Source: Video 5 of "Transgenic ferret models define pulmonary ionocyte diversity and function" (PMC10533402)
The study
The authors make genetically modified ferrets to trace, remove or alter pulmonary ionocytes, rare airway epithelial cells rich in the anion channel CFTR, and study what these cells do in the airway.

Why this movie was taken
It is part of a set of single-cell halide transport tests. Ferret tracheal basal cells (FOXI1-CreERT2::CFTR L/L) were grown into an epithelium at an air-liquid interface; hydroxytamoxifen deletes CFTR in ionocytes and switches on a halide sensor, YFP-H148Q/I152L (yellow). The sensor dims when iodide enters the cell and is much less affected by chloride. The movie shows one live CFTR-deleted ionocyte by confocal microscopy. The basal side is in chloride buffer; after a baseline, a small volume of iodide buffer with forskolin and IBMX (drugs that stimulate CFTR) is added to the apical side. A printed label, "Apically challenged with I- buffer", refers to this addition. Single panel. Scale bar 33 µm. Frame interval and total real time are not given.

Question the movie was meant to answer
How does YFP brightness in an ionocyte without CFTR behave before and after apical iodide is added?

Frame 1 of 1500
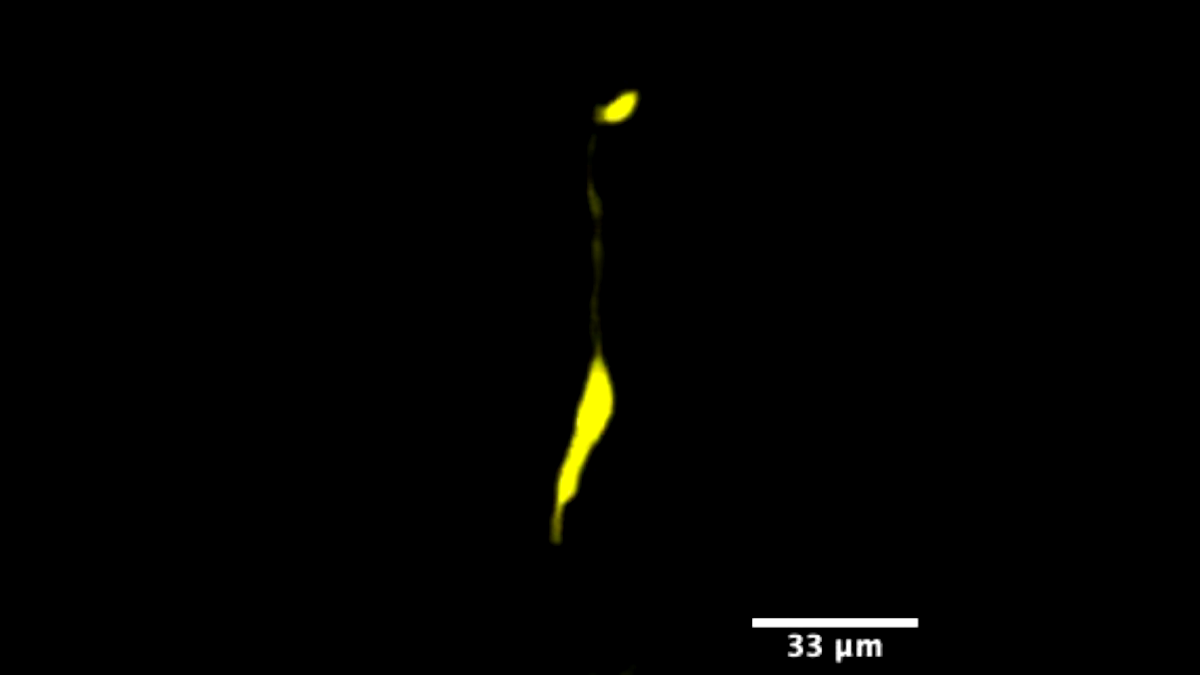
The filmed cell is a pulmonary ionocyte at rest, its cytosol loaded with YFP-H148Q/I152L and its CFTR gene targeted for deletion by the same hydroxytamoxifen-activated Cre that switched on the sensor. Its neighbours carry no visible sensor, so this rare cell stands out alone within an otherwise dark epithelium. The cell has a spindle-shaped body about 30 µm long, a short process at one end, and a thin, beaded process of roughly 45 µm leading to a bright swelling. That swelling is probably the same cell's ending, though a neighbouring labelled cell is possible. Long processes are known from other ionocytes, but this view does not establish which end is apical.

Normally, cAMP-dependent phosphorylation opens apical CFTR, letting anions cross in whichever direction their electrochemical gradient favours. Iodide also passes through CFTR, and once inside it quenches the sensor. Forskolin and IBMX raise cAMP, so apical iodide will test how much entry remains without CFTR, through other channels or exchangers.

The challenge label is absent, so this is baseline: strong fluorescence fits a cytosol with little iodide. The body looks near display saturation, which could hide a small early loss, so the dimmer processes may be more revealing.

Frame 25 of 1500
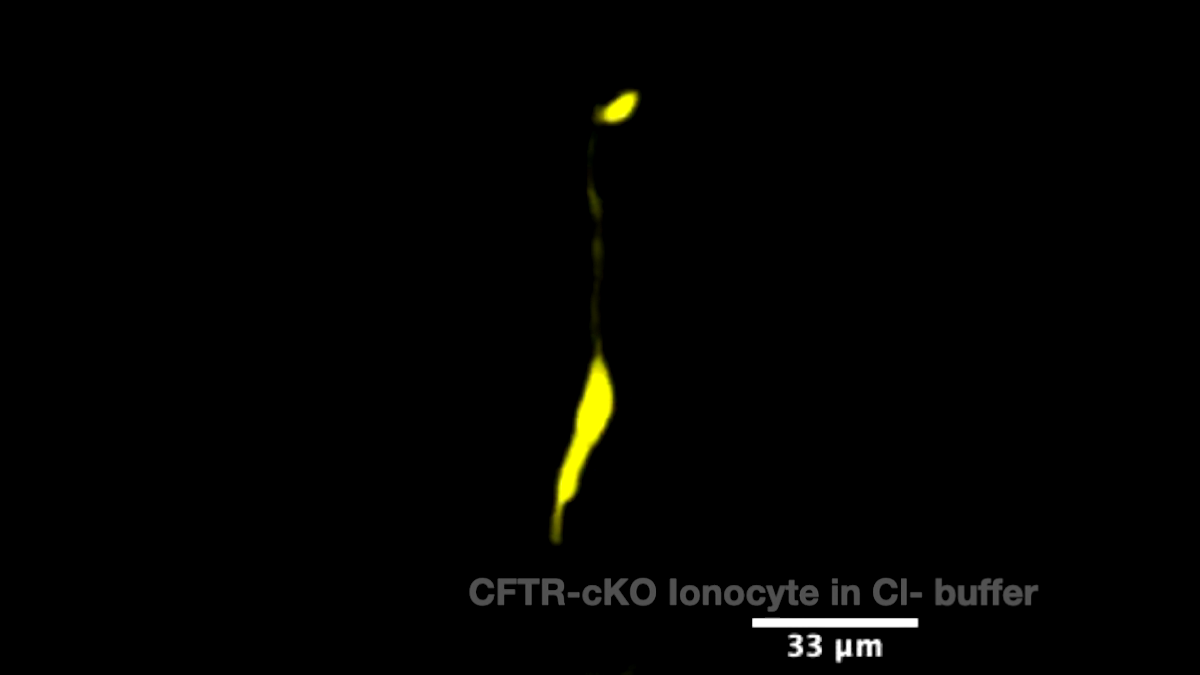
The CFTR-deleted ionocyte is holding a steady resting state: its sensor signal shows no sustained change in the body, either process or the distant swelling, and the cell keeps its shape. The label now names the condition as a CFTR-cKO ionocyte in chloride buffer, confirming that iodide has not yet been added.

Because this YFP variant also responds to pH, steady fluorescence in the unsaturated processes suggests that neither cytosolic halide nor pH is shifting much, and that bleaching is slight over this short stretch. It does not mean anion traffic has stopped. Chloride may still be crossing the membrane through other channels, cotransporters or exchangers, but balanced entry and exit would leave the signal flat, and the sensor reads chloride weakly anyway. The baseline therefore says nothing yet about how much apical anion permeability remains without CFTR.

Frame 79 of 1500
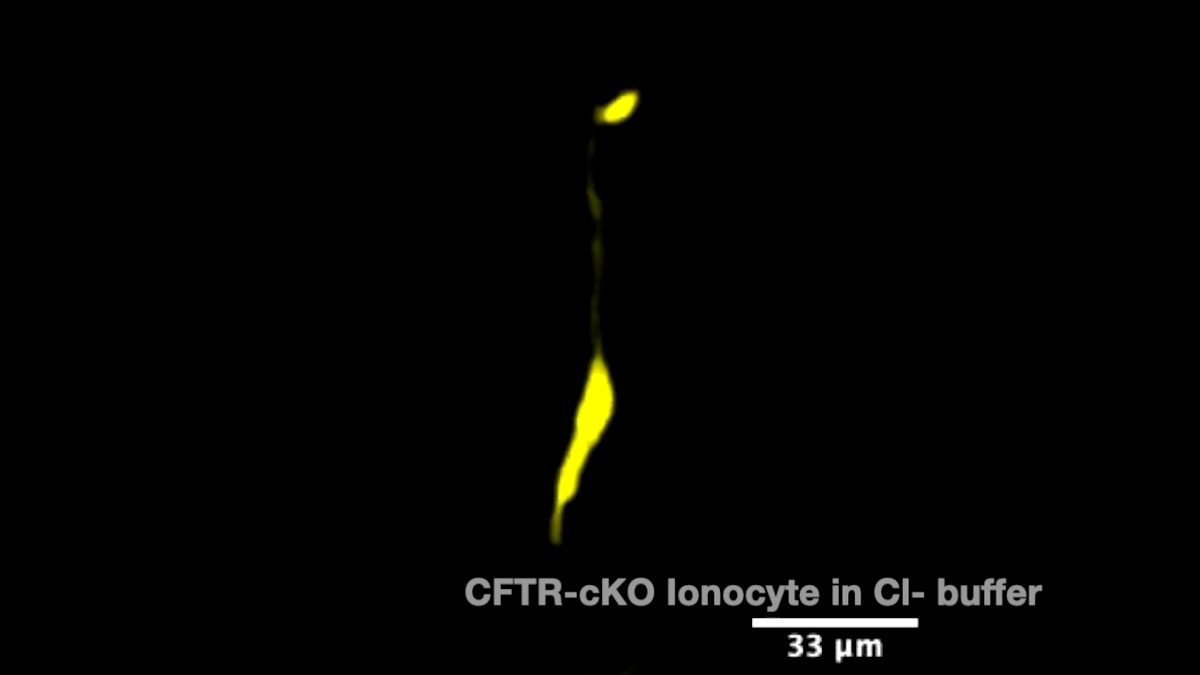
The CFTR-deleted ionocyte remains at rest in chloride buffer. The YFP sensor shows no sustained loss in the body, the short process or the distant swelling, and the cell's outline holds. Small brightness differences along the thin, beaded process are no larger than its flicker, so they do not indicate local halide entry.

The longer baseline makes progressive bleaching or a steady pH drift less likely as the cause of any later, abrupt dimming, although the saturated body could still hide a slow loss. The stable outline also gives no sign of marked swelling or shrinkage, as would be expected if solute entry and exit are roughly balanced. None of this separates a cell without CFTR from one that has it, because neither would be expected to quench the sensor strongly before iodide is present.

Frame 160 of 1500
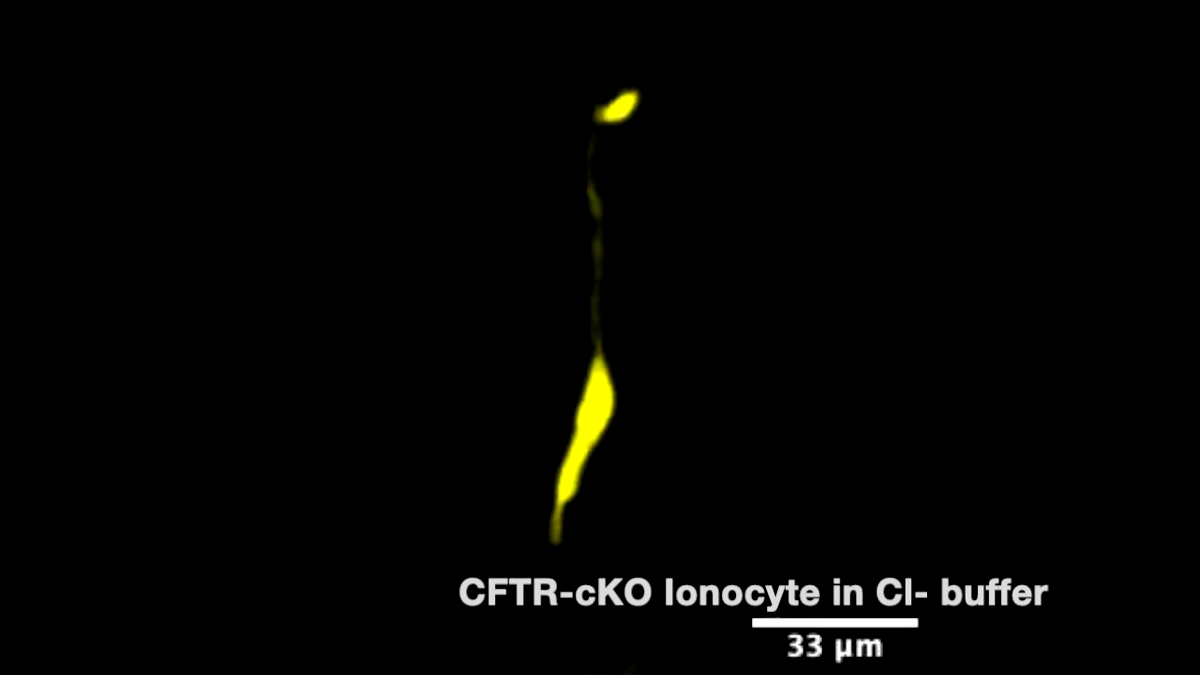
The CFTR-deleted ionocyte is still at its chloride-buffer baseline, with no loss of sensor signal anywhere and a stable shape. The short process, which is dim enough to reveal a modest loss, keeps its brightness, and the body and distant swelling remain strong. The thin, beaded process and the tapered neck where it joins the body are, if anything, about 5% brighter. Neither iodide entry nor bleaching would brighten the sensor, and the short process does not share the rise, so a slight focus drift is a likelier cause than a halide or pH change across the cytosol.

This steadiness strengthens the reference for the coming challenge but still does not test the deletion. The cell can hold its resting ion balance in chloride whether or not its apical membrane is permeable to anions; only an inward iodide gradient, with cAMP raised, will put that permeability to the test.

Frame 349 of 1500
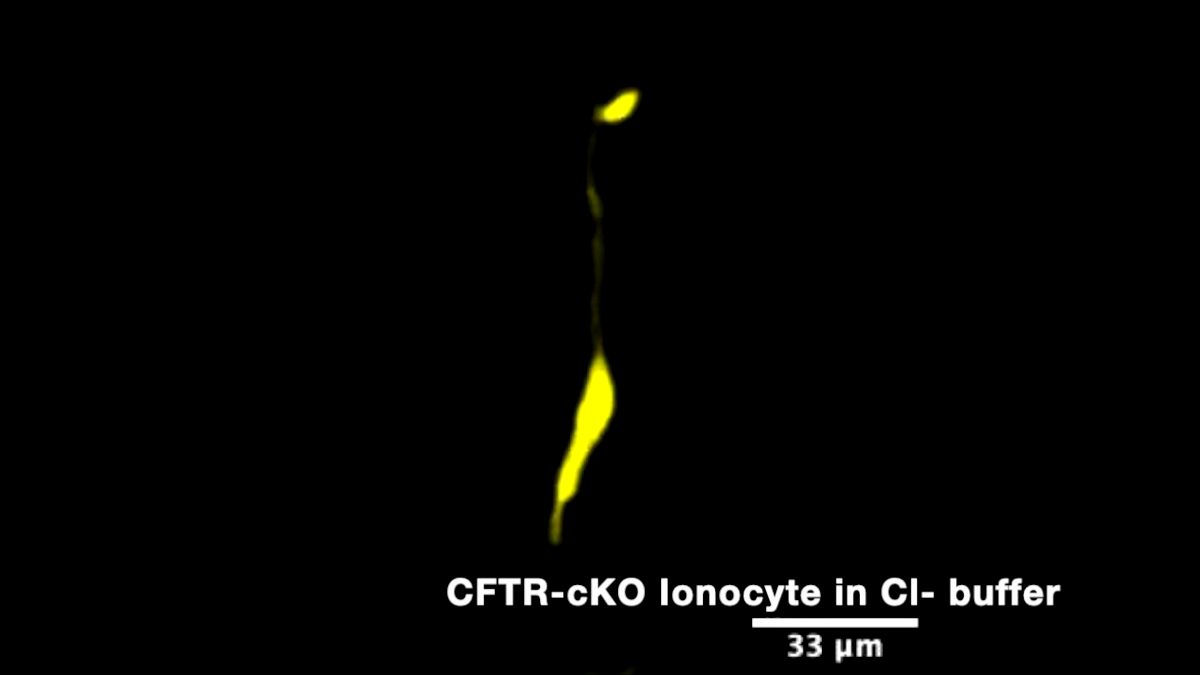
The CFTR-deleted ionocyte stays at its resting state in chloride buffer: it loses no sensor signal over this longer stretch. The short process varies only within its flicker, so there is no sign of quenching or a cytosol-wide pH shift. The tapered neck, and the thin process's brightest bead, brighten slowly by about 10%. Because other parts do not share this, the cell is probably drifting very slightly within the optical section rather than changing its halide content.

The cell also keeps its soluble sensor protein, which argues that its plasma membrane is intact and that it is tolerating the imaging. That matters for what follows, because a leaking or dying cell could dim for reasons unrelated to iodide entry. With the label still naming chloride buffer, the remaining apical anion permeability is untested.

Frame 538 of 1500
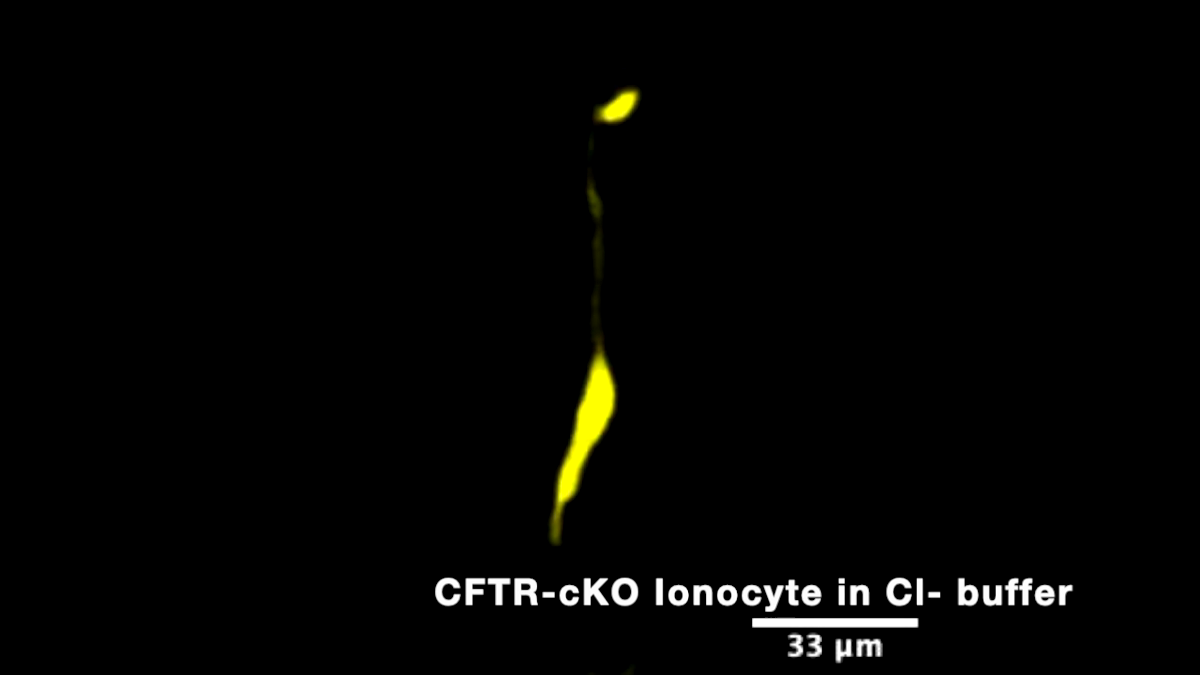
The CFTR-deleted ionocyte remains in its chloride-buffer resting state, with no abrupt loss of sensor signal in the body, short process or distant swelling. The tapered neck goes on brightening, by about another 9%, while the faintest stretch of the thin process, nearest the swelling, dims by roughly a quarter. The rest of the thin process changes by only a few percent, with its brightest bead slightly up, and the short process is about 3% lower.

A cell-wide rise in chloride, fall in pH or bleaching should not brighten one part of a continuous cytosol while dimming another. These mixed, gradual changes are better explained by a slight tilt or focus drift, which slender parts would show most. The resting cell therefore gives no evidence of a changing halide level, and iodide entry would be best recognised as a faster loss shared by several parts of the cell after the challenge.

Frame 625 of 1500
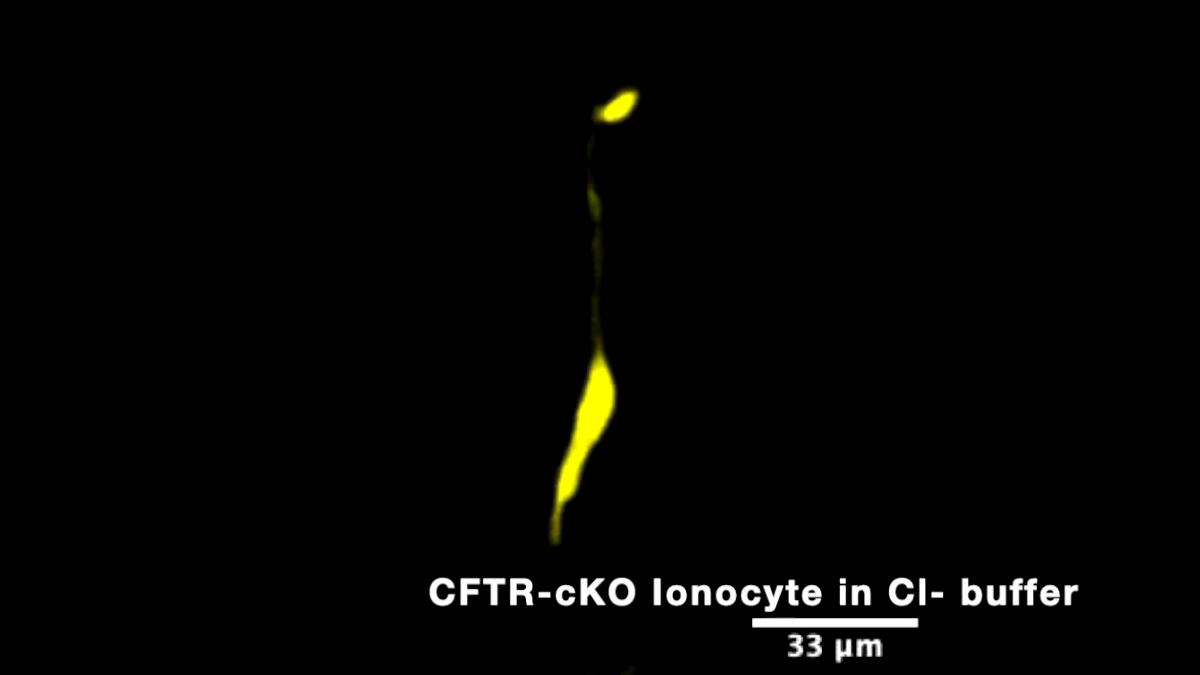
The CFTR-deleted ionocyte is still in chloride buffer and shows no abrupt sensor loss or change in shape. Over this stretch the tapered neck brightens by a few percent more, the thin, beaded process holds within about 2%, and the short process is at most 3% lower. The body and distant swelling remain close to saturation, so a small change there would be hidden.

These opposite small changes do not make a cell-wide fade, so neither bleaching nor a rise in chloride nor acidification is evident; a very slow shift in focus can explain them. The baseline is therefore a good one: the displayed signal of the whole cell is about 3% above its starting value rather than sloping downward. Dimming shared across several parts of the cell after the challenge would stand out against it.

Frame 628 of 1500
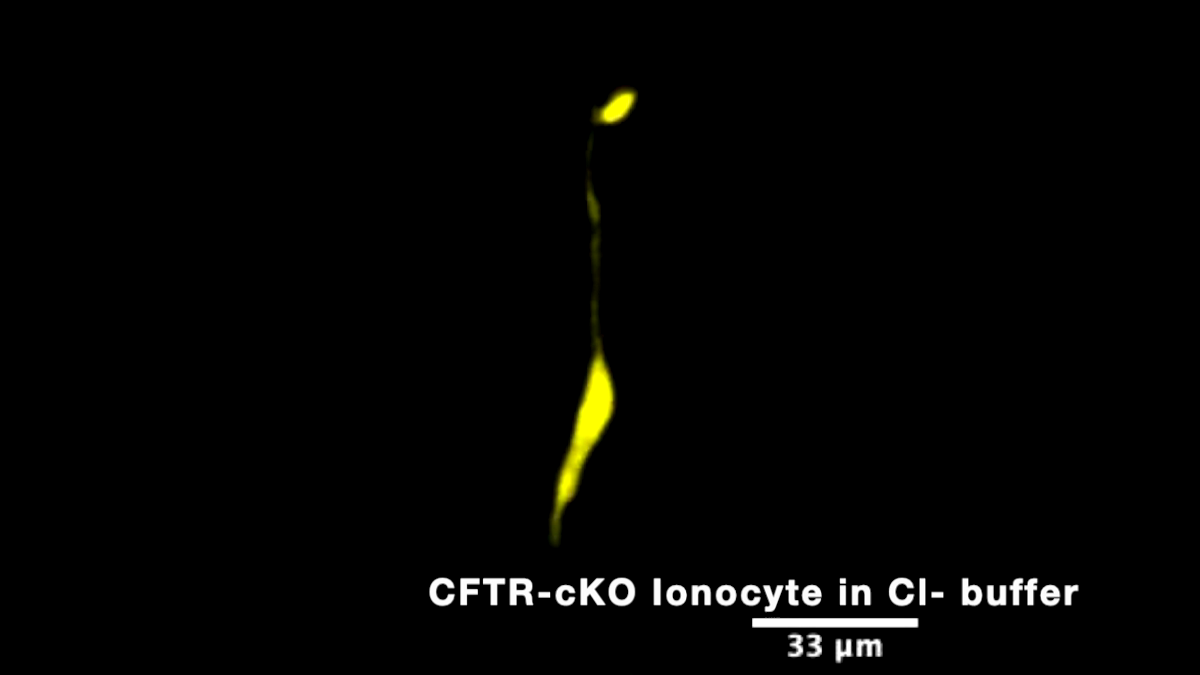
The CFTR-deleted ionocyte shows its first abrupt change, which looks like mechanical displacement, probably from fluid being added apically, more than halide entry. Within three frames the narrow half of the body and the waist above it drop out of saturation, and the short process loses about 30% of its signal. Meanwhile the thin, beaded process becomes about 30% brighter. The thin process and distant swelling slide sideways by roughly 0.3 µm while the body stays in place, so the two ends move differently, as in a slight tilt.

Iodide cannot brighten this sensor, so opposite changes in one cytosol point to parts moving into and out of the optical section. The label still reads chloride buffer, but it need not mark the addition. In the companion movies of wild-type ionocytes, an equally sudden drop of about 10% comes before the challenge label, both with iodide and with chloride alone. A jolt of this size therefore needs no iodide entry, though some local entry near the short process cannot be excluded; continued, shared dimming would support it.

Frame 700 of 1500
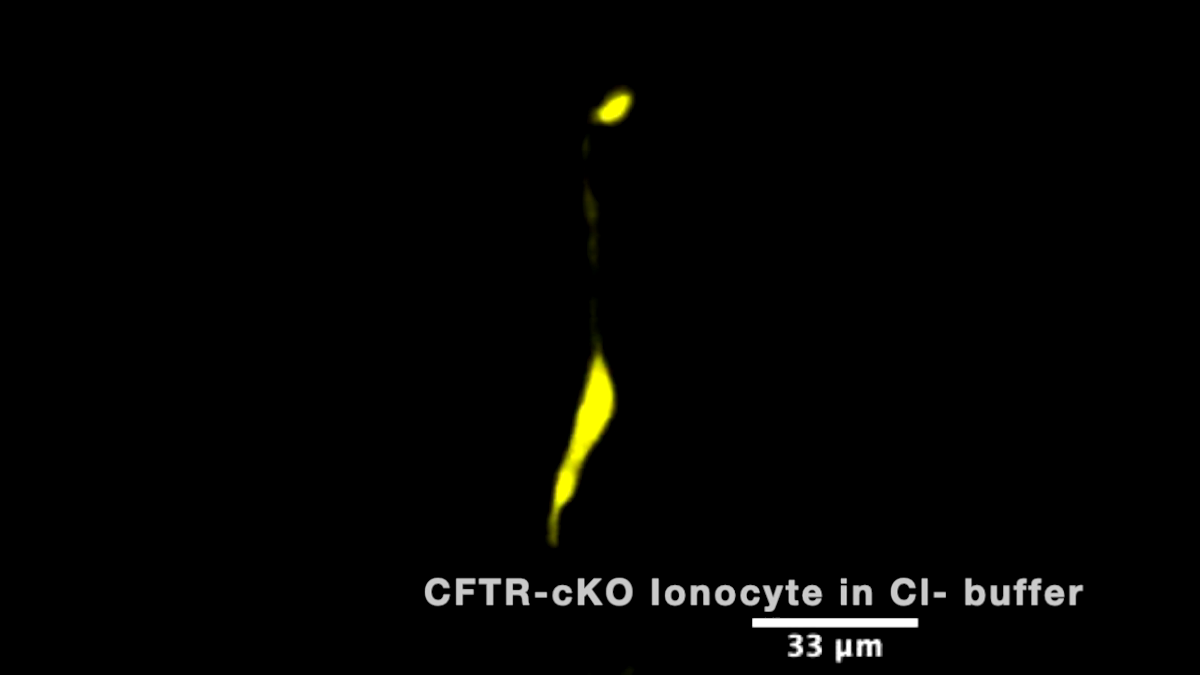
The CFTR-deleted ionocyte gives no sign of cell-wide iodide entry, because its two ends change in opposite directions. After a few more small shakes, the short process returns to its brightness before the jolt, the narrow half of the body rises about 10% above it, and the waist recovers only in part. The thin, beaded process loses about half its signal, until stretches of it almost disappear. The wide part of the body and the distant swelling stay near saturation.

Iodide should spread along a continuous cytosol within seconds and would not brighten one end while quenching the other. The cell has more probably tilted or settled in the optical section, bringing the short process into focus as the thin one leaves it. Dimming of the thin process alone therefore does not demonstrate entry, though a local contribution favoured by its high surface-to-volume ratio is possible. If the jolt was the apical addition, the cell is already facing iodide. In the companion movie of a wild-type ionocyte, every part dims after its jolt, which is not what happens here.

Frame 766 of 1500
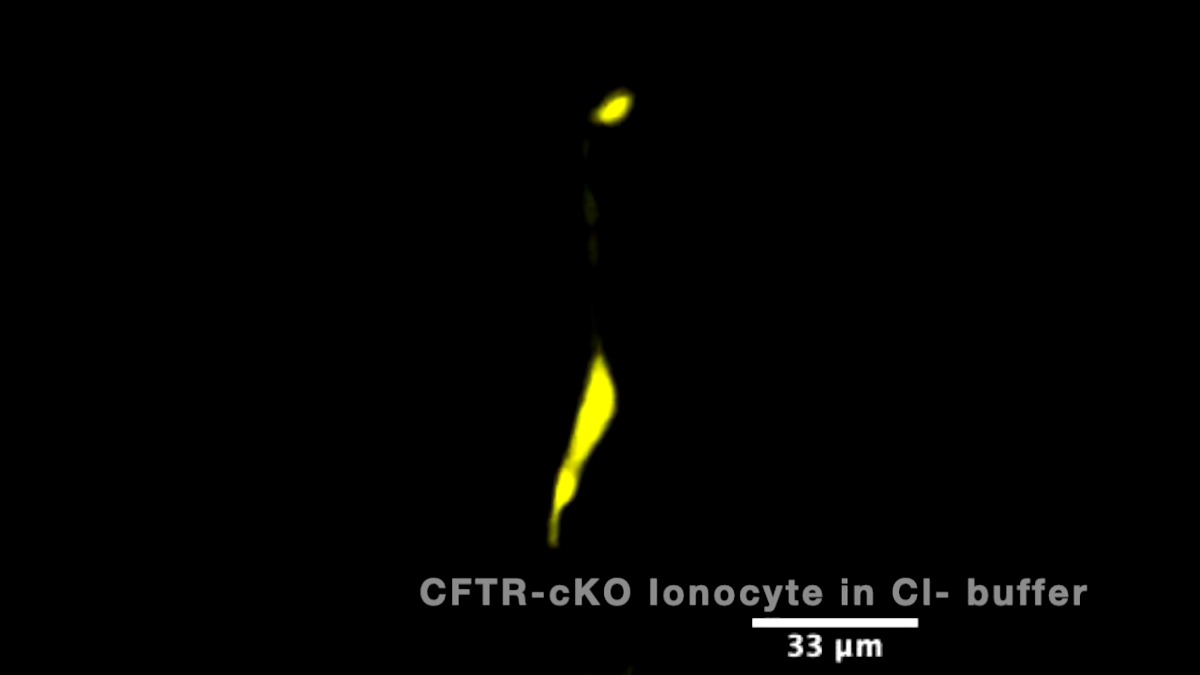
The CFTR-deleted ionocyte keeps most of its sensor signal and still changes in opposite directions at its two ends. The thin, beaded process loses another 40%, the tapered neck dims by about 8% and the distant swelling by about 5%. The short process brightens by some 12 to 15%, and the narrow half of the body by about 8%. The waist, below saturation since the jolt, dims slightly.

A purely cell-wide cause, whether bleaching, acidification or iodide entry, should not brighten the short process. Continued settling or tilting through the optical section fits better, because the loss is gathered at one end and the gain at the other. A small iodide leak cannot be excluded while the brightest regions remain saturated. The chloride label is fading out, but as the addition may already have happened at the jolt, it does not show that the cell is still unexposed.

